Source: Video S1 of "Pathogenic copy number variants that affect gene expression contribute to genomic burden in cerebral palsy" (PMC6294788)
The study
The authors search exome data from people with cerebral palsy for deletions and duplications and compare them with gene expression. One deletion covers a single gene, PDCD6IP. To test this gene in an animal, they inject one-cell zebrafish embryos (Tübingen strain) with morpholinos that block translation or splicing of the zebrafish gene pdcd6ip, or with a control morpholino, and examine the larvae at 4 days post fertilisation for movement and body form.

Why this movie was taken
It is the control of a pair; the other movie shows a larva injected with the translation-blocking pdcd6ip morpholino. Here a larva injected with the control morpholino is filmed in a dish or well, in plain greyscale transmitted light with no fluorescent marker. Single panel. The age is probably 4 days, but is not stated for the movie. Frame interval, scale and whether the larva is touched or otherwise stimulated are not given.

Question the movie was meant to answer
How does a control-injected larva look and move, as a reference for larvae with pdcd6ip knocked down?

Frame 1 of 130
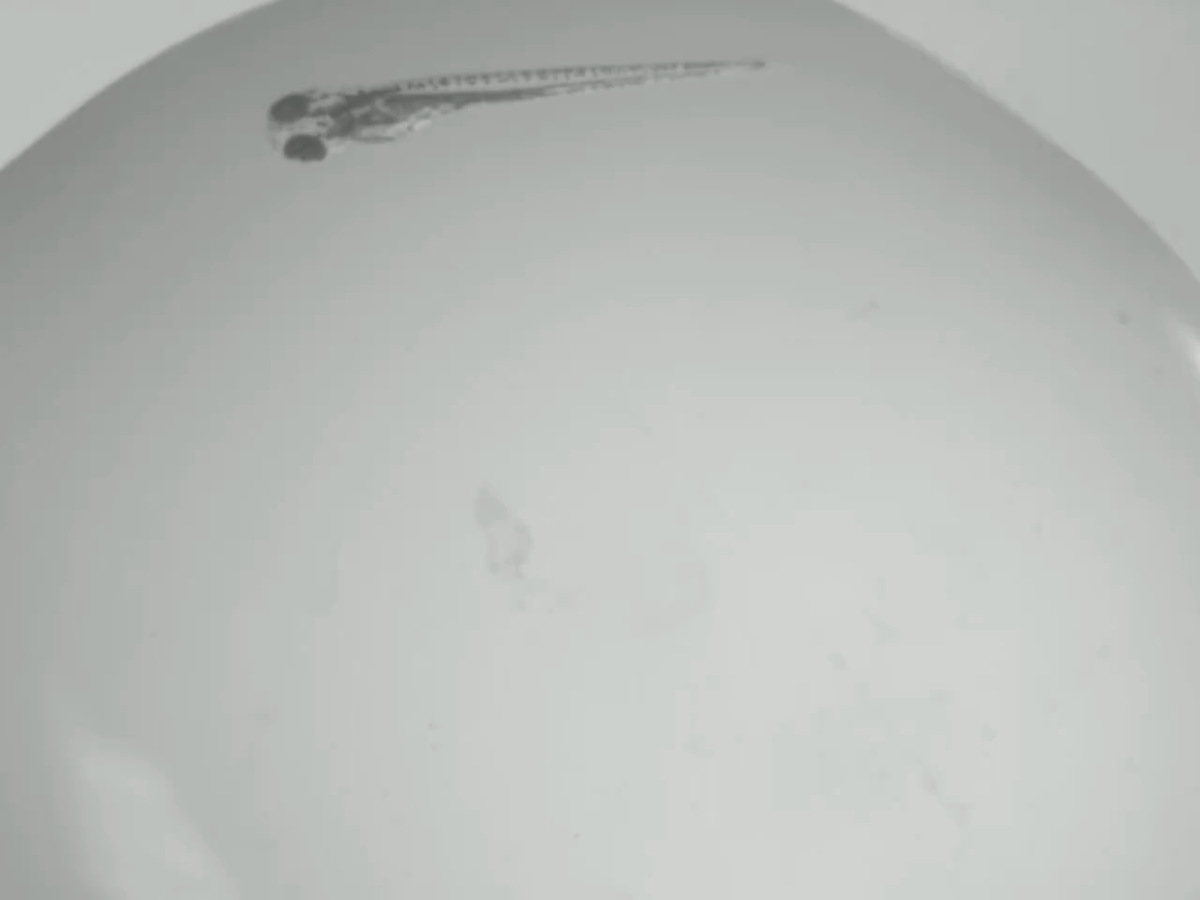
The animal is a zebrafish larva whose swimming circuit is already working at about 4 days, its probable age here. In larvae of this age generally, hindbrain reticulospinal neurons, including the Mauthner cells that trigger fast escapes, drive spinal circuits. Motor neurons then contract the segmental muscle blocks on alternate sides, bending the trunk against the stiff notochord, so that short swim bouts are separated by rest. This control-injected larva sets the reference for asking whether losing pdcd6ip disturbs body form or that motor output. The gene encodes ALIX, an ESCRT-associated protein that works in membrane scission, endosomal sorting and membrane repair.

The larva's body form looks normal: the trunk and tail extend straight behind the head, with no obvious curvature or swelling around the heart. Melanin supplies most of the contrast, filling the retinal pigment epithelium of both large eyes and the melanophores spaced in rows along the trunk and tail. Both eyes and the belly are visible together, so the larva is probably seen obliquely or is slightly rolled. It lies near the dish wall with no bend in its axis, which suggests rest between bouts, although one frame cannot exclude a glide.

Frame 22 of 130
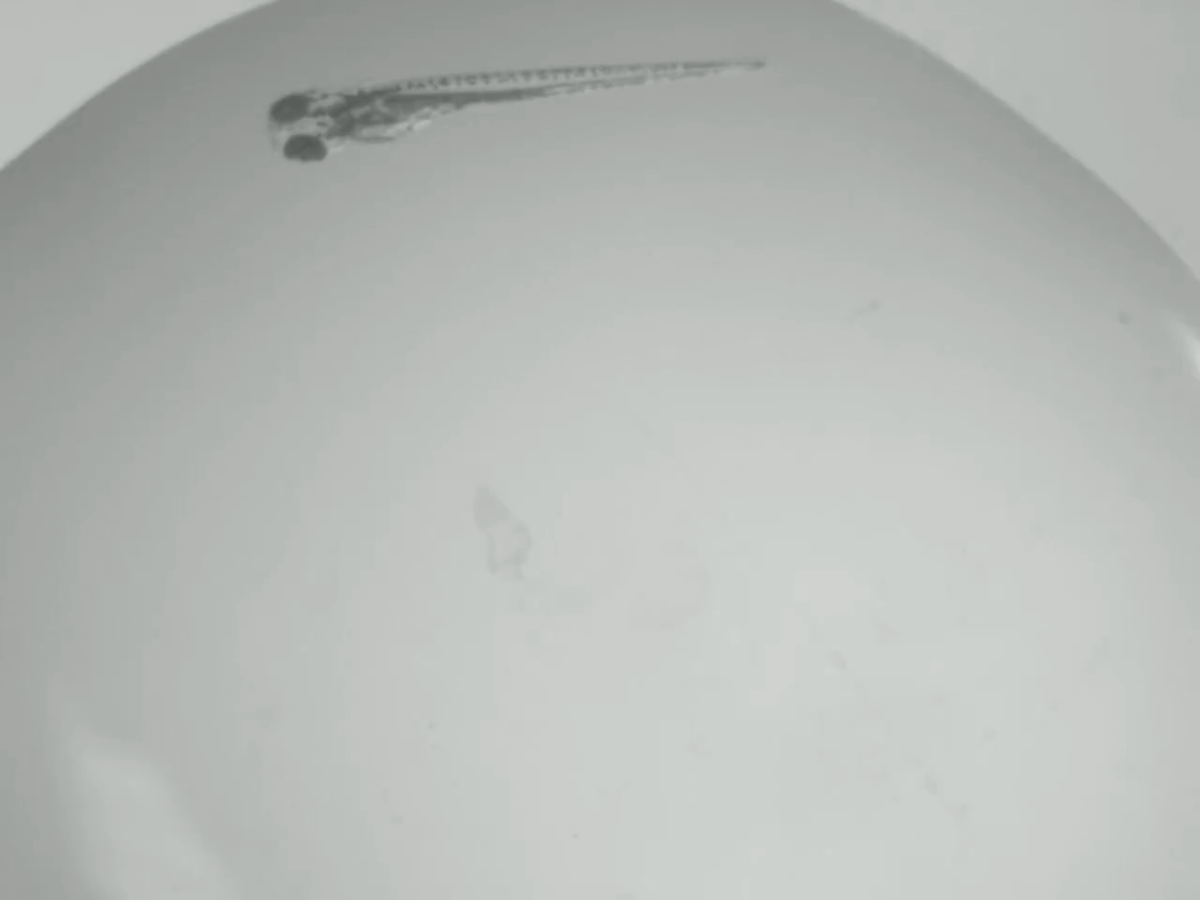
The larva stays at rest through this interval: its head, trunk and tail tip keep the same position and the body axis stays straight, so the glide left open earlier is now very unlikely. Its spinal motor circuit is therefore not producing visible swimming output, and no flick of the tail or turn of the head appears in the frames sampled. In zebrafish larvae generally, such pauses are a normal part of intermittent swimming, in which the spinal circuits stay quiet until descending commands from the brainstem recruit them.

Stillness alone cannot separate a healthy pause from an inability to move, so the control's motor competence remains untested here. The frames also do not resolve heartbeat or fine fin movements, and with no known frame interval the length of the rest cannot be stated.

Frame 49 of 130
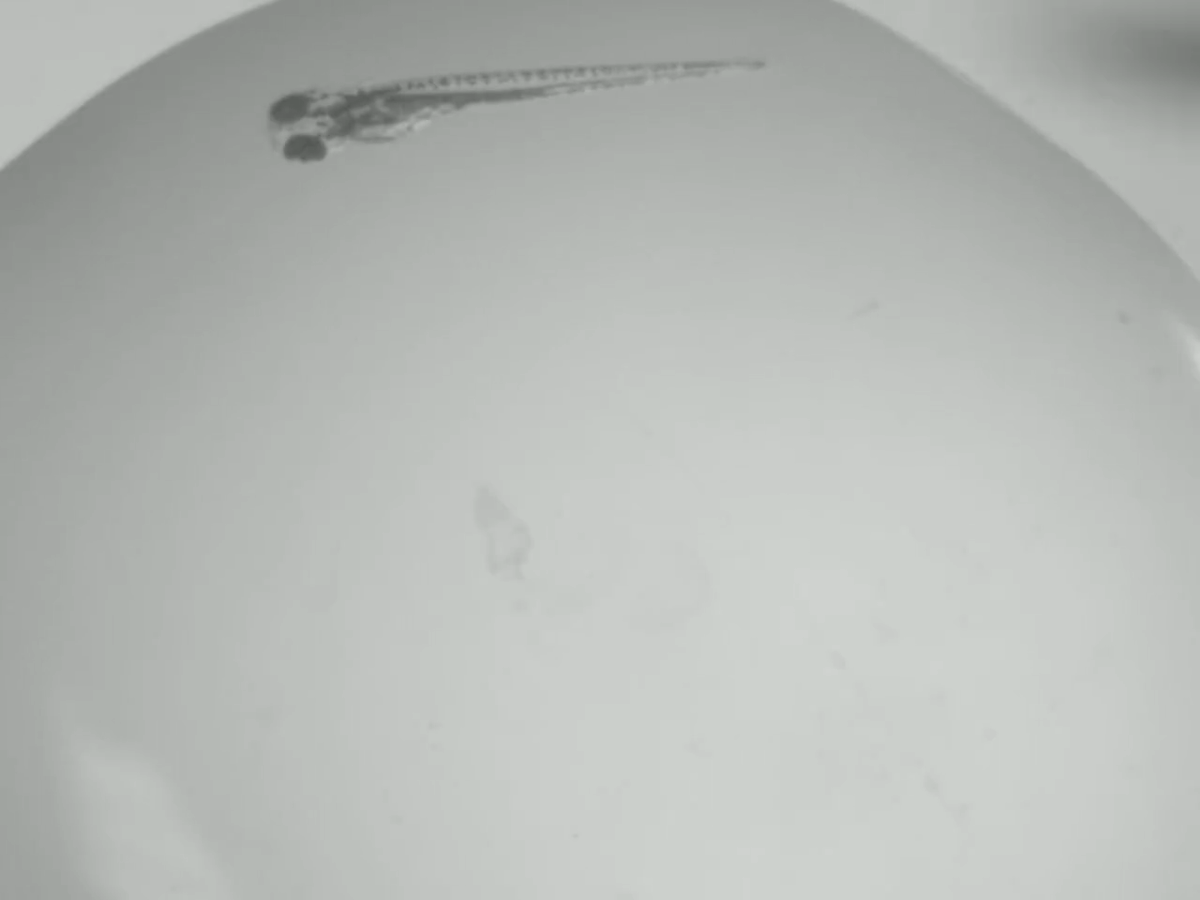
The larva is still at rest, with no bend in the trunk or tail and no shift of the head, so its spinal circuits have yet to produce a visible movement. What has changed is its surroundings: by this frame an out-of-focus dark object has appeared beyond the dish rim, on the tail side. It is probably a probe or hand being brought in to stimulate the larva, though its identity cannot be confirmed.

The object has not visibly touched the larva, so the lack of response says nothing yet about touch sensitivity. Larvae of this age can in general also react to looming shadows or water vibration, but no such reaction shows here; the object may be too distant or too recent to act as a stimulus. If contact follows, it would test the route from skin sensory neurons through the spinal cord and hindbrain to muscle, which spontaneous rest leaves untested.

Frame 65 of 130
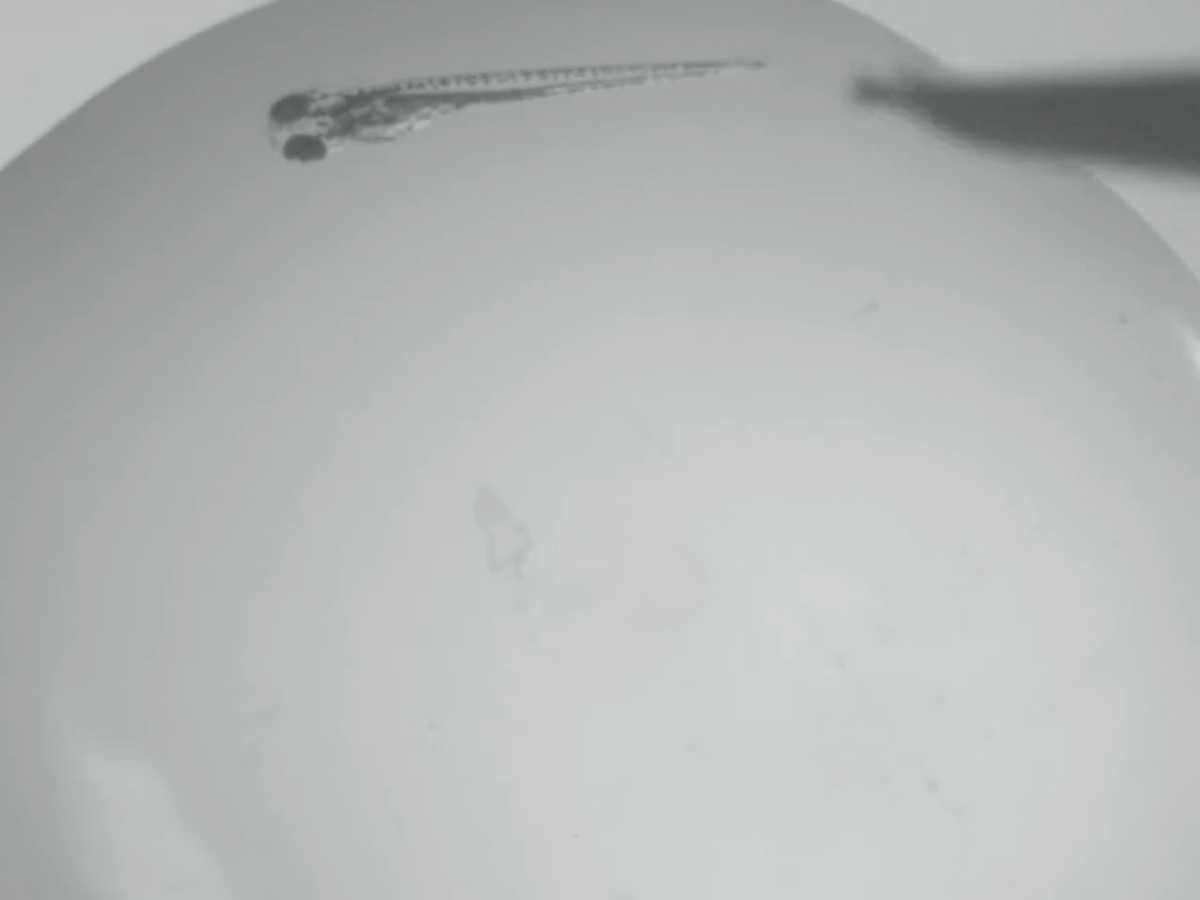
The larva holds still as a probe approaches its tail, so whatever shadow or water movement the probe makes has not yet driven its escape circuits to a visible response. The dark object noted earlier is now clearly a tapered instrument, reaching over the dish rim to within about a fifth of a body length of the tail tip, while the head, trunk and tail keep their places.

Larval zebrafish can in general detect nearby water flow with lateral line hair cells and looming shadows with the retina. Here those inputs are probably weak: the probe comes from behind, and its blurred outline suggests that it may still lie above the larva's plane, perhaps outside the water.

With no contact visible, touch sensitivity remains untested. A tail touch would be sensed by Rohon-Beard and dorsal root ganglion neurons in the skin, whereas a head touch would mainly recruit trigeminal neurons.

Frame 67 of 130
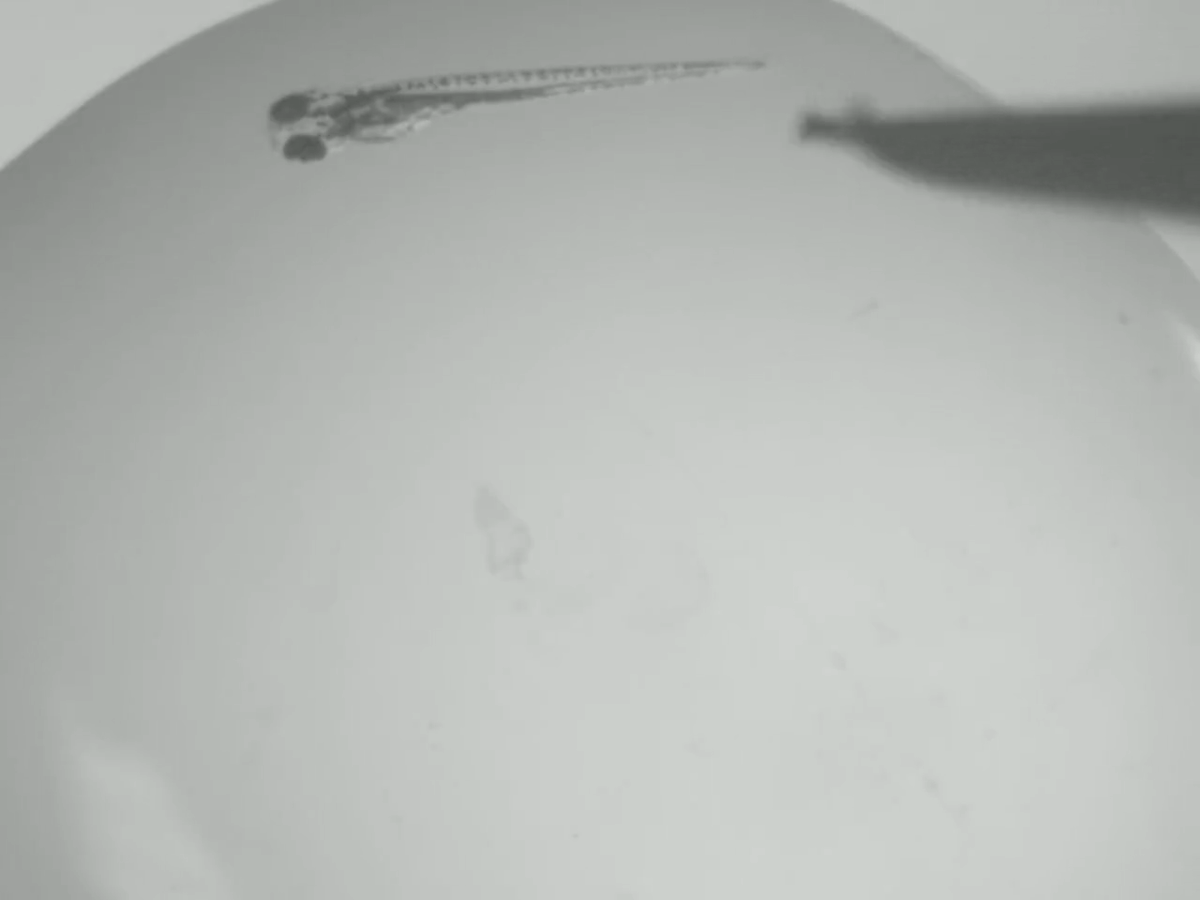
The larva still holds its resting posture: neither trunk nor tail bends, even as the probe jerks forward and sideways, with its tip now about a seventh of a body length from the tail tip. Any disturbance this produces has therefore not visibly recruited the spinal swimming circuits. The probe blurs midway through the interval, so it is moving fast, but it still shows a gap from the skin in this view and the touch pathway has not been engaged.

The tip's outline is somewhat crisper than before, so it may be coming down toward the larva's plane, though slower motion would sharpen it too. If it is in the water, the lateral line hair cells on the tail probably receive a stronger flow cue than before. The continued stillness could then mean that the cue is below the escape threshold, or simply that too little time has passed for a response; it is not evidence of a sensory or motor defect.

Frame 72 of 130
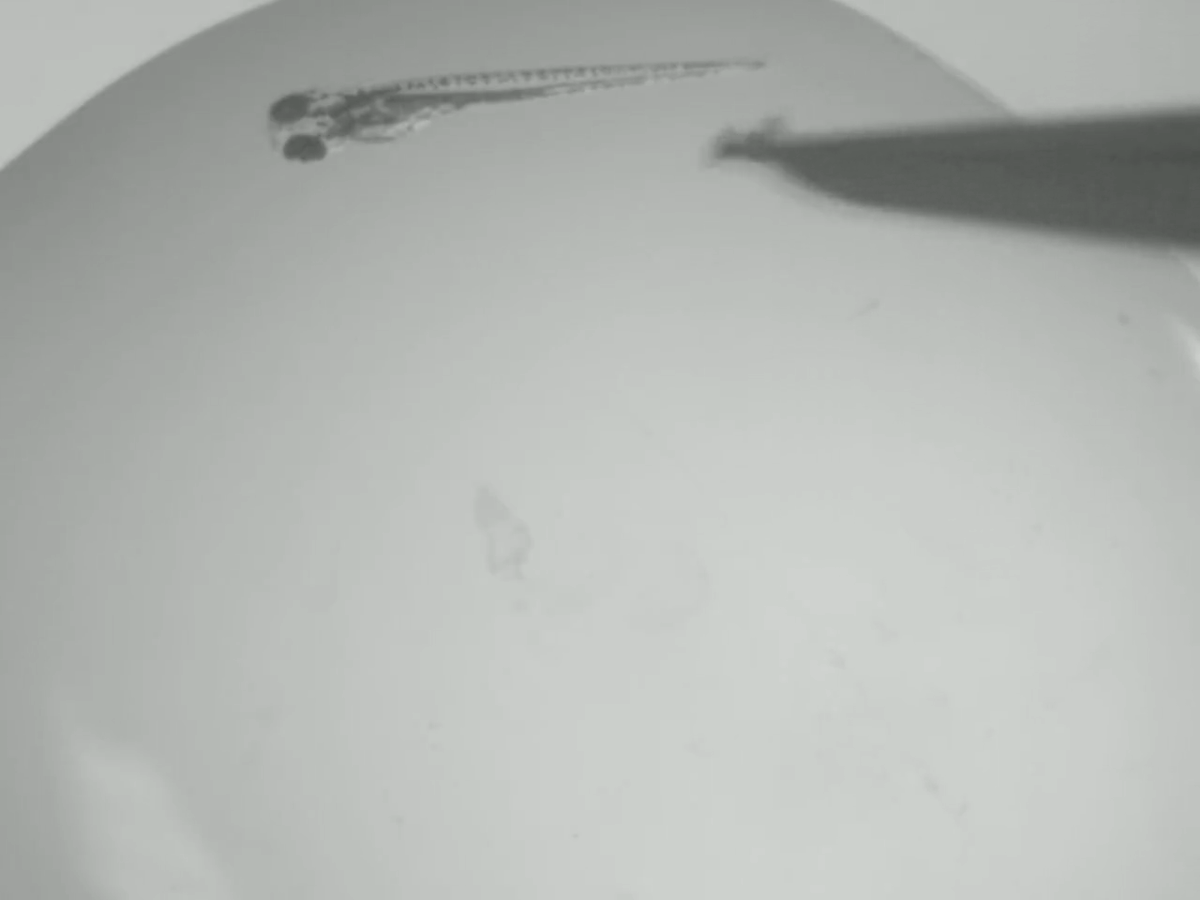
The larva still produces no visible motor output, although the probe now reaches alongside its tail: the tip has passed the level of the tail tip on the belly side, while the head, trunk and tail have not moved. The gap to the skin remains about a seventh of a body length in this view, because the probe has moved sideways as well as forward, so skin touch neurons have probably not been engaged.

The probe advances in small steps, with the largest in the final frame. In zebrafish larvae generally, fast escapes are favoured by abrupt stimuli that bring the Mauthner cells to threshold, and a gradual approach drives them less effectively. Any flow reaching the tail's lateral line therefore probably remains below threshold. The probe is also still behind the head, where the eyes see poorly. The stillness fits a resting larva not yet adequately stimulated, but it does not yet demonstrate motor competence.

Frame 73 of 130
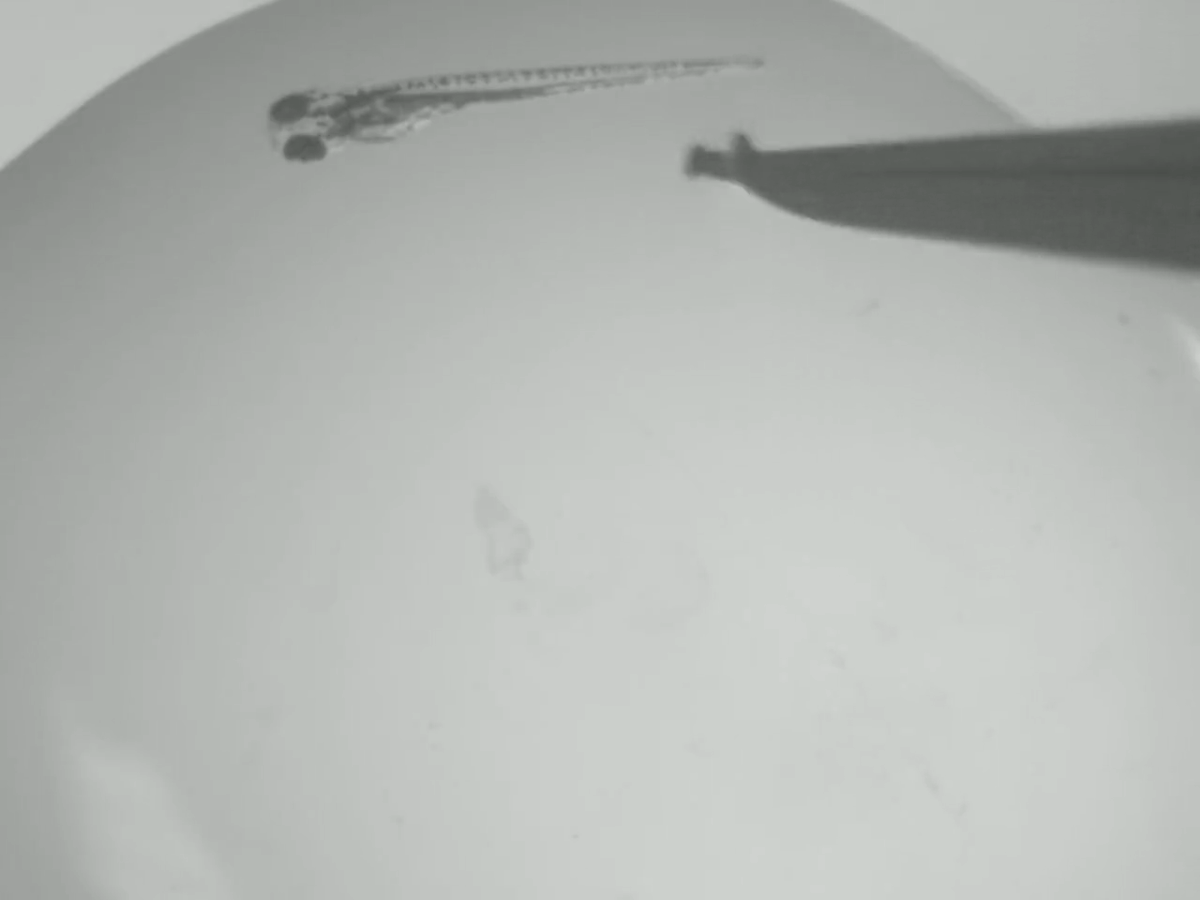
The larva stays at rest, with its trunk and tail still straight and its head in place, so its escape circuits have not visibly responded to the probe's latest small advance. The tip has moved a little further toward the head along the belly side but also slightly away from the body. It remains about a sixth to a seventh of a body length from the skin, so touch neurons are probably still not engaged.

The tip and shaft are now clearly sharper, which could mean that the probe has reached nearly the larva's depth or simply slowed after the previous frame. If it is now in the water, lateral line hair cells along the tail and trunk probably sense some flow, apparently too weak to trigger an escape. A single frame step may also be too short to include the response, so this stillness does not indicate a sensory or motor deficit.

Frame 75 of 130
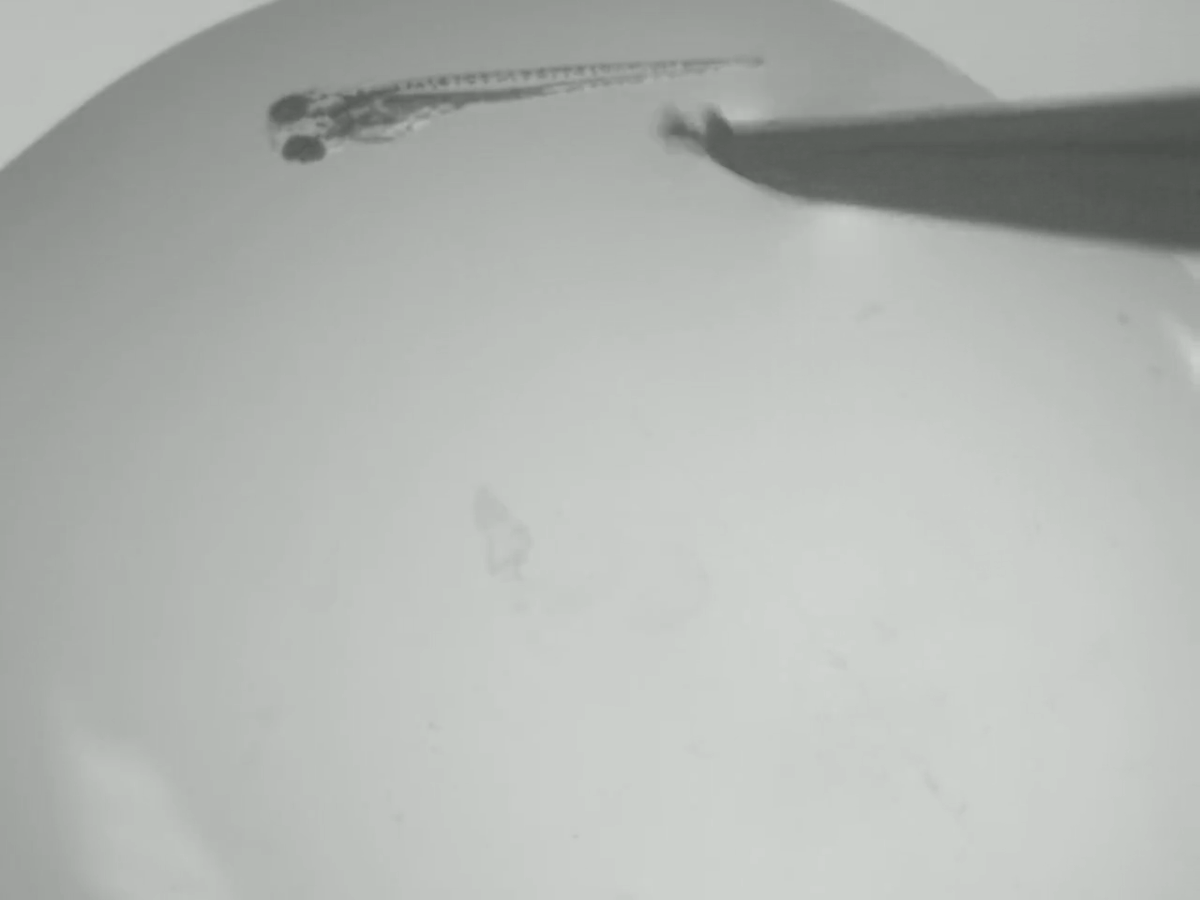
The larva remains at rest while the mechanical stimulus probably becomes stronger: its trunk and tail stay straight and its head keeps its place, so no escape bend has begun. The probe tip has swung toward the belly side of the tail, roughly halving the gap to about a fourteenth of a body length, but still without visible contact.

New bright patches flank the probe, probably because it has just met the water surface and the curved meniscus is bending the light. The earlier suggestion that the probe might already be in the water at frame 73 is therefore less likely, and the preceding stillness probably reflects little or no water-borne stimulation.

A surface disturbance could now reach lateral line hair cells on the tail and, if abrupt enough, those of the inner ear, both of which can excite Mauthner cells in larval zebrafish. Either this input is still below threshold or the response has not had time to appear; touch remains untested.

